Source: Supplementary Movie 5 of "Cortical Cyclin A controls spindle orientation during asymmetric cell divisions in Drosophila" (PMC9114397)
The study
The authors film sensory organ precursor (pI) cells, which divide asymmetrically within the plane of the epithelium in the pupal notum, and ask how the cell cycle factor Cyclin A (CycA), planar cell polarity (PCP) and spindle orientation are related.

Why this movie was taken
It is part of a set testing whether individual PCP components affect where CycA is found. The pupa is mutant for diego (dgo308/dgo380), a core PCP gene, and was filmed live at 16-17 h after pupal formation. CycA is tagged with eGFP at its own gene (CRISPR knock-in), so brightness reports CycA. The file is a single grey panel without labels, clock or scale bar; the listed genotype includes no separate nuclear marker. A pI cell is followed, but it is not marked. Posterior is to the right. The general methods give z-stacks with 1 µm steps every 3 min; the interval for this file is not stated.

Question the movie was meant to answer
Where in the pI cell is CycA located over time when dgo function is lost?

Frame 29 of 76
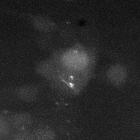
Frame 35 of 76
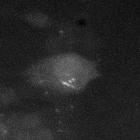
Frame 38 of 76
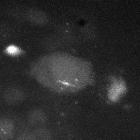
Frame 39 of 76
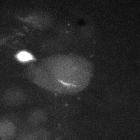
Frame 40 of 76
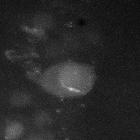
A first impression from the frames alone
Without normal Diego, CycA still builds one coherent cortical crescent, but on the lateral side instead of the posterior. Seen: a thin line thickens into one continuous curved band (frames 35-40), then lies along the lateral margin of the nearly round cell in frame 41, far from the posterior pole. Known: wild-type precursors gather CycA at the apical-posterior cortex through Dishevelled and Meru (PMC12084343). Inference: forming the crescent and aiming it are separable, so a self-organised Frizzled/Dishevelled cap may persist without normal Diego and point in a near-arbitrary direction. This is one cell without a membrane marker.

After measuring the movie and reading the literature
Cyclin A cap forms but points sideways without Diego
In one fly bristle-precursor cell with disturbed Diego, Cyclin A still gathers into a curved cap at the cell edge before division, but the cap faces sideways rather than rearward, and the authors already report such misaimed caps in this mutant.

What could not be tested comes first. Fz and Dsh were not imaged in this cell, so a self-organised cap is inference. 'Near-arbitrary direction' needs neighbour polarity and many cells. The later division axis cannot be read, and the crop's orientation rests on the legend.

Bristle precursors normally gather Cyclin A at the posterior apical edge just before division. In the single dgo308/380 cell of this movie (1 of 1), a thin line beside bright dots becomes one band, clean in frames 36-41. In frames 37-41 it is 15-21 px long, and its outward normal is -97 to -109 degrees from posterior. In frame 41 the lateral rim is the brightest sector (79.9 against 43-60), and the field had moved only 0-2 px. By frame 42 the band is hardly there. Its position, unlike its normal, overlaps one control cell.

The crescent appears in 3 of 3 control cells, with normals of -63 to +17 degrees in clean frames; one irregular early clump gives +67. Control Movie 4 shows the same inset line reaching the rim as the cell rounds. In one dsh1 cell the same detector finds nothing longer than 9 px, against 21 px in its control. In the other dgo movie I examined nine cells: five have a band more than 90 degrees from posterior, one is posterior-lateral, and three could not be scored, of which one has bands on both sides and one is called posterior by the authors. These bands are short and the reading jumps between frames, so this count is approximate.

The best explanation is the usual cortical crescent, formed but misaimed in disturbed planar polarity. Residual Diego is not excluded, so 'without Diego' means 'in this mutant'.

The paper already reports this: a crescent in 93% of dgo cells, citing this movie, 'not strictly oriented toward the posterior pole', shown in Supplementary Fig. 4b and repeated to reviewers. That polarity can form unaimed is known from fz, dsh and Vang mutants. Two small points remain. The example cited for a 'posterior' crescent is lateral. And the figure's cell 1, called anterior, looks by eye like a Movie 6 cell turned by 90 degrees, whose band is posterior-lateral in the movie; a different cell or time is possible.

Verdict: a real, correctly described observation in one cell. The core of the interpretation stands but is the paper's own result; the self-organisation part is untested. Interest is low.

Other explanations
(1) Normal spread of control directions: this cell's normal is 34-57 deg beyond the most lateral of only 3 controls, but its position overlaps that control. About 10%.
(2) Apical face off-centre over the cell body: probably explains why the line is inset in frames 28-39 (70% as a contributor; inferred). It does not by itself turn the line's normal.
(3) Non-cortical object (centrosomes, debris): the dots may be centrosomes or puncta, but the band reaches the rim and shares the control sequence. About 5%.
(4) Rotated or wrongly oriented crop: cannot be tested, no landmark or scale; posterior-right is the legend's word. About 7%, raised because Suppl. Fig. 4b panel 1 looks by eye like Movie 6 cell I (frame 39) turned 90 deg counter-clockwise.
(5) Residual dgo function: not testable here; it affects the word 'without', not the observation.
(6) Local neighbour-led swirl instead of arbitrary direction: not testable without neighbour polarity.

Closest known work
PMC9114397 (source, opened): same genotype, reporter and result; it is the nearest paper. Left as new: only the measured normal and length in this one cell.
PMC2637423 (Gomes 2009, passages opened): fz, dsh, Vang and fmi mutations randomise SOP division; polarity can form without being aimed. Differs: Pon, Pins and centrosomes, no CycA; no dgo data in the passages read.
PMC12084343 (Meru 2025, passages opened): CycA and Meru colocalise at the posterior cortex and act in Mud positioning; no dgo experiment in the passages read.
PMC2082130 (2007, passages opened): in wing, Diego is not needed for intercellular polarity signalling and probably promotes intracellular asymmetry.
PMC7458395 (review, passages opened): core proteins self-organise; cytosolic members are needed for uniform orientation.
PMC5493435: search result only.

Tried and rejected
Stage drift for the inset-to-rim change: 0-2 px, rejected. Duplicate frames: none. Bright passing bodies as the source: no overlap with the band in frames 28-41. Later division axis: signal reaches background by frame 47, no chromatin marker, not possible. Automatic scoring of Movie 6: often picked a punctum, so counts are by-eye choices. Figure-to-movie image correlation for cell 1: figure pixels were not available in the sandbox, so compared by eye only.

